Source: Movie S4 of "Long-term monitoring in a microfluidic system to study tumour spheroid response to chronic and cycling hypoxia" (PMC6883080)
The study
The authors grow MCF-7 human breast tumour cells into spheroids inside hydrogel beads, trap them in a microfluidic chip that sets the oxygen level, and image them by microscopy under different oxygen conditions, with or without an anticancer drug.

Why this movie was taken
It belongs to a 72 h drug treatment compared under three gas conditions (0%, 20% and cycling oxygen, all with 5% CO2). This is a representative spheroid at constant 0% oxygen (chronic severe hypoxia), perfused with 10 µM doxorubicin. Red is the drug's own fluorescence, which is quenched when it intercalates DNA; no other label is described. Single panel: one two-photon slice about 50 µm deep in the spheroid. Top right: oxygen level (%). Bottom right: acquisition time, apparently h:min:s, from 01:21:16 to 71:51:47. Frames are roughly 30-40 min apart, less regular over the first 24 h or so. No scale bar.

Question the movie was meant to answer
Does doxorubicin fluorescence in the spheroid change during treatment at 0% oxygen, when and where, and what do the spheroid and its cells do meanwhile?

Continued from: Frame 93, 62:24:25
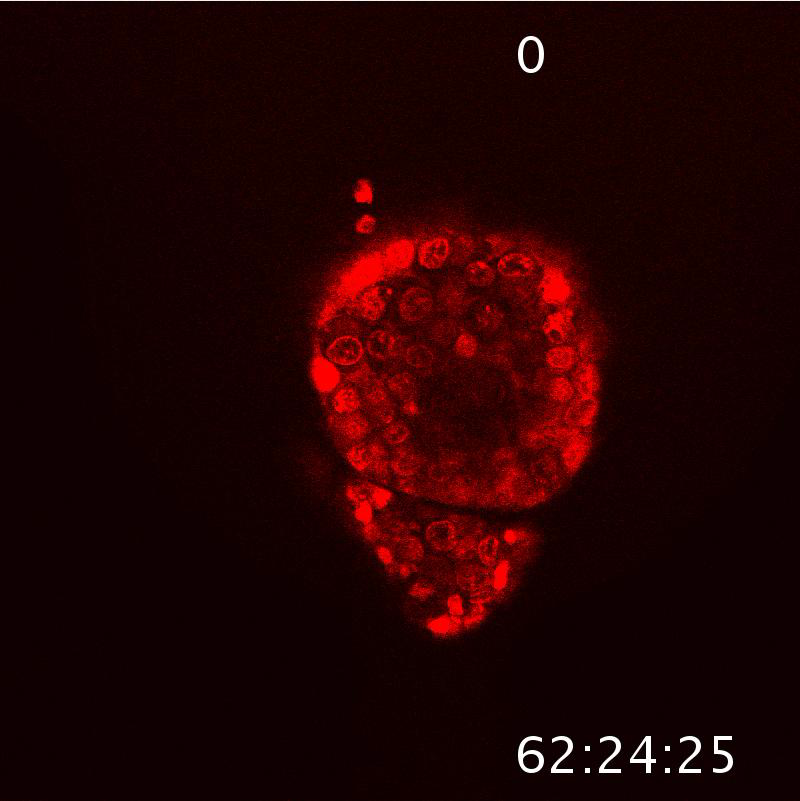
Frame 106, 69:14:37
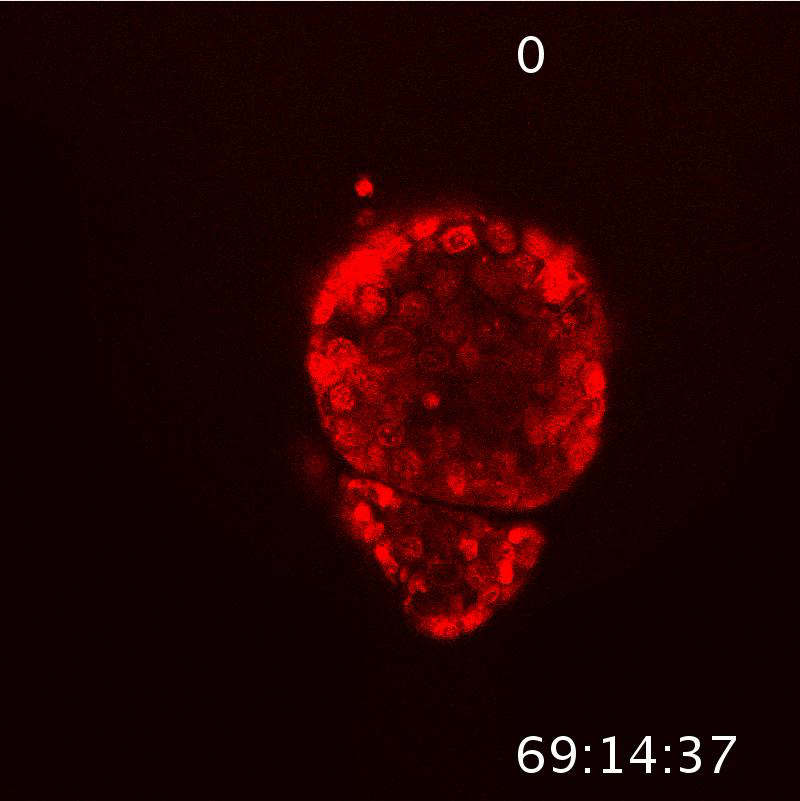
The main spheroid's doxorubicin-loaded outer layer thickens into brighter patches, but its core gains no clear signal. Inner ringed cells remain outlined, though several dim by 69:14, so the earlier inward spread partly depended on the slice. The section widens gradually, by about 9% in area, mostly away from the cleft, and the nearer outlying body fades mainly after 65:32. A slowly shifting plane can explain both; swelling is a real alternative, since in this study other spheroids swell at 0% oxygen and shrink again when oxygen returns.

The intensely filled margin cell is lost after 63:58, replaced by mottled cells by 64:29; its long persistence is therefore weak evidence of lasting damage. On the opposite flank, a bright cluster becomes jagged beside dark gaps from 67:07, perhaps injured cells retracting.

The compact bright body near the core's edge, perhaps a shrunken cell or fragment, moves toward the core by roughly two-thirds of a nuclear width. One ringed cell beside it shifts part of the way, but three other landmarks around it barely move, and the body stays sharp. That fits cells migrating or rearranging within the spheroid better than a tilting slice, though its motive force is not shown.

The second mass loses its clearest rings by 65:32 while its loaded edge persists. Both masses remain cohesive.

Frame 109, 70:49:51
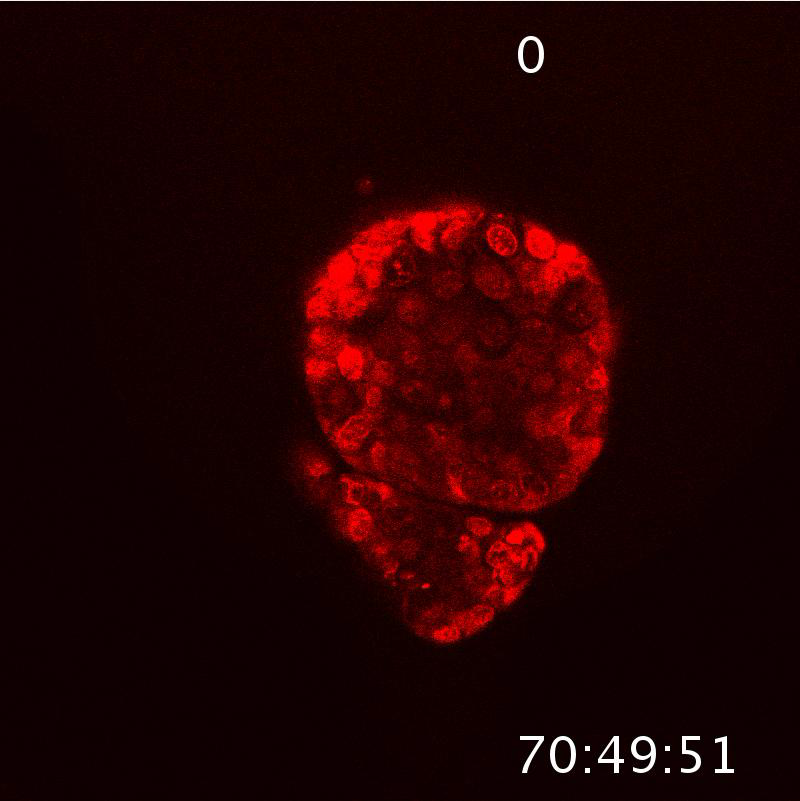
The main spheroid's doxorubicin-loaded rim persists around a dim core as three days near completion, with no clear further inward advance. The change by 69:46 is mostly a new slice: the compact body near the core vanishes, the farther outlying body, until now intense, dims sharply, and other cells come into view. The spheroid's section widens by a further 6% or so, through the same shift of plane, swelling, or both. A body outside the spheroid beside the cleft gradually sharpens to 70:49.

On the side facing away from the cleft, an oval ring with bright internal spots stays clear from 69:46, edged by a dark gap. It is probably a nucleus with unquenched drug at its envelope and nucleoli, while the gap could be drug-poor cytoplasm or space left by shrinkage. Neighbouring cells look evenly filled, so drug handling remains uneven. The earlier jagged cluster smooths, weakening my suggestion that injured cells were retracting there.

In the second mass, the loaded edge beside the cleft resolves into rings around darker centres, perhaps nuclei or vacuoles in stressed cells. Both masses remain cohesive, so the frames still do not establish cell killing.

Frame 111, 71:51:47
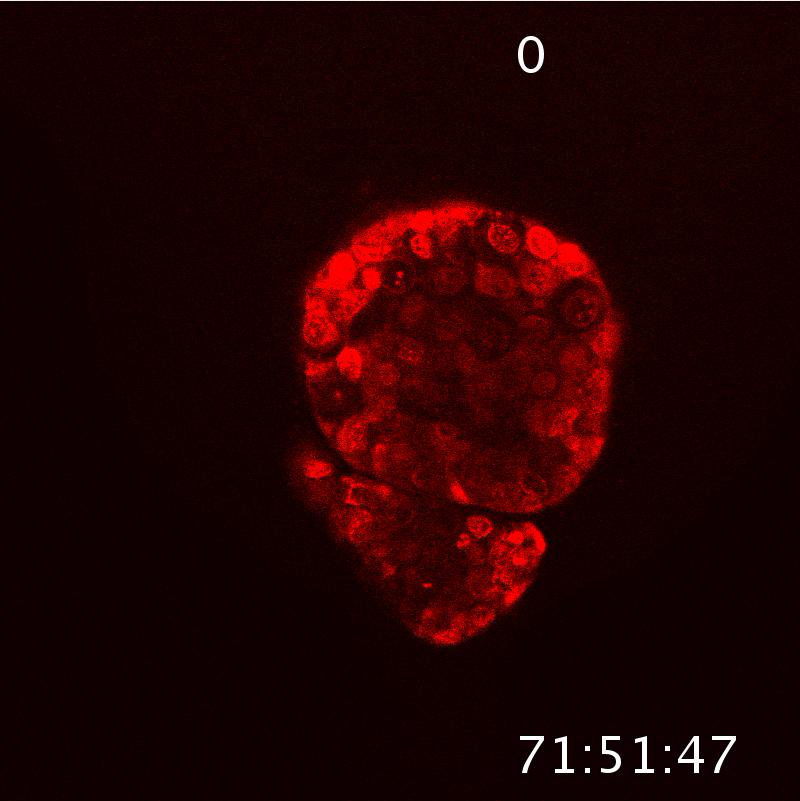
The spheroid ends three days of anoxic doxorubicin exposure with a loaded rim and a core that stays dim, and this last hour brings no clear further inward advance. Its section is now about a quarter larger than at 49 h, when the rim was already bright. The recent shift of slice accounts for part of this, but swelling of oxygen-starved cells, seen in this study's other spheroids at 0% oxygen, may add to it.

The clearest cells show how unevenly drug is held. On the flank opposite the outlying bodies, a dim disc with bright spots gradually sharpens inside a broad dark halo, and a dark cell near the cleft shows a single central spot by 71:51. These are probably nuclei with drug at nucleoli, sitting in drug-poor cytoplasm or vacuoles of enlarged cells; shrinkage gaps are an alternative. Many filled ovals at the rim look like nuclei too, so quenching is incomplete and much of the visible drug is nuclear.

The oval ring facing away from the cleft dims as its gap widens, a new ring beside the outlying bodies peaks at 71:20, and the farther body nearly vanishes, so the slice is still drifting. In the second mass, the ringed hollows blur. Both masses stay cohesive; neither survival nor death is shown.

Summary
MCF-7 cells packed in a spheroid take up doxorubicin from the perfused medium while outer cells probably bind it and slow its passage inward. DNA-bound drug is quenched, so brightness does not measure total drug, but most resolved cells show it in and around nuclei. Drug reached the trap between 00:55 and 01:21, when the spheroid was darker than its surroundings; by 09:14 its cells outshone the medium, the turnover falling in an unrecorded gap. At 17:27 a modest signal favoured the margin. The rim brightened most steeply between about 35:02 and 37:36, was more continuous by 43:16 and changed little after about 60 h. By 62:24 visible cells extended several layers deep around a smaller dim core. By 71:51 the rim remained intense, with dark halos around some nucleus-like discs, while the core still lagged. The main spheroid became rounder and, from about 50 h, its section widened by about a quarter; it stayed cohesive, and its cleft with the second mass persisted. Slice changes contributed, mainly before 25 h and after 69 h.

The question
Largely answered for this slice. Doxorubicin fluorescence clearly rises at 0% oxygen while the surrounding medium does not brighten. It rises first and most in outer cells; at 71:51 the rim is still about 2.5 times brighter than the core above background, with no clear inward advance after about 62 h. In the study's example spheroid at 20% oxygen (Movie S5), of similar section and imaged at the same nominal depth, the core ends nearly as bright as the rim, and the cycling example lies between. Light loss at depth alone therefore does not readily explain the dim core, but with one spheroid per condition an effect of hypoxia remains a guess. The authors report cell migration, and some movement is visible: between 62:24 and 69:14 a compact body moved inward past landmarks that stayed put. Neither mass breaks up or clearly shrinks, but the frames cannot show whether cells live, die or divide. In MCF-7 monolayers with normal oxygen the 72 h half-inhibitory dose was 29 µM (PMC3707755), so survival of many cells at 10 µM would not be surprising.

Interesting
First, rings with bright internal patches (43:16, 62:24) probably mark nuclei with unquenched drug at the envelope and nucleoli. I am fairly confident, since the companion movies show the same pattern; a spectrally separate DNA dye, nucleolar and envelope markers, and doxorubicin lifetime imaging would test it.

Second, the section widens from about 50 to 72 h although the rim hardly brightens after 60 h. The study's other spheroids swell at 0% oxygen, and some cells here look enlarged, with nuclei in broad drug-poor halos (55:11, 71:51). Swelling is plausible, but a slice moving toward the equator would also widen the section. Z-stacks with a volume marker, drug-free controls at 0% oxygen, and membrane-integrity and caspase reporters would separate swelling, vacuoles and dying cells.

Third, the cleft persists from 09:49 to 71:51 without visible fusion. Two spheroids may be kept apart by matrix, or anoxia or drug may weaken the adhesion and movement that fusion needs. I am confident that the cleft persists in these slices, but the cause is a guess. Full 3D imaging, E-cadherin staining and drug-free controls at 0% and 20% oxygen would help.

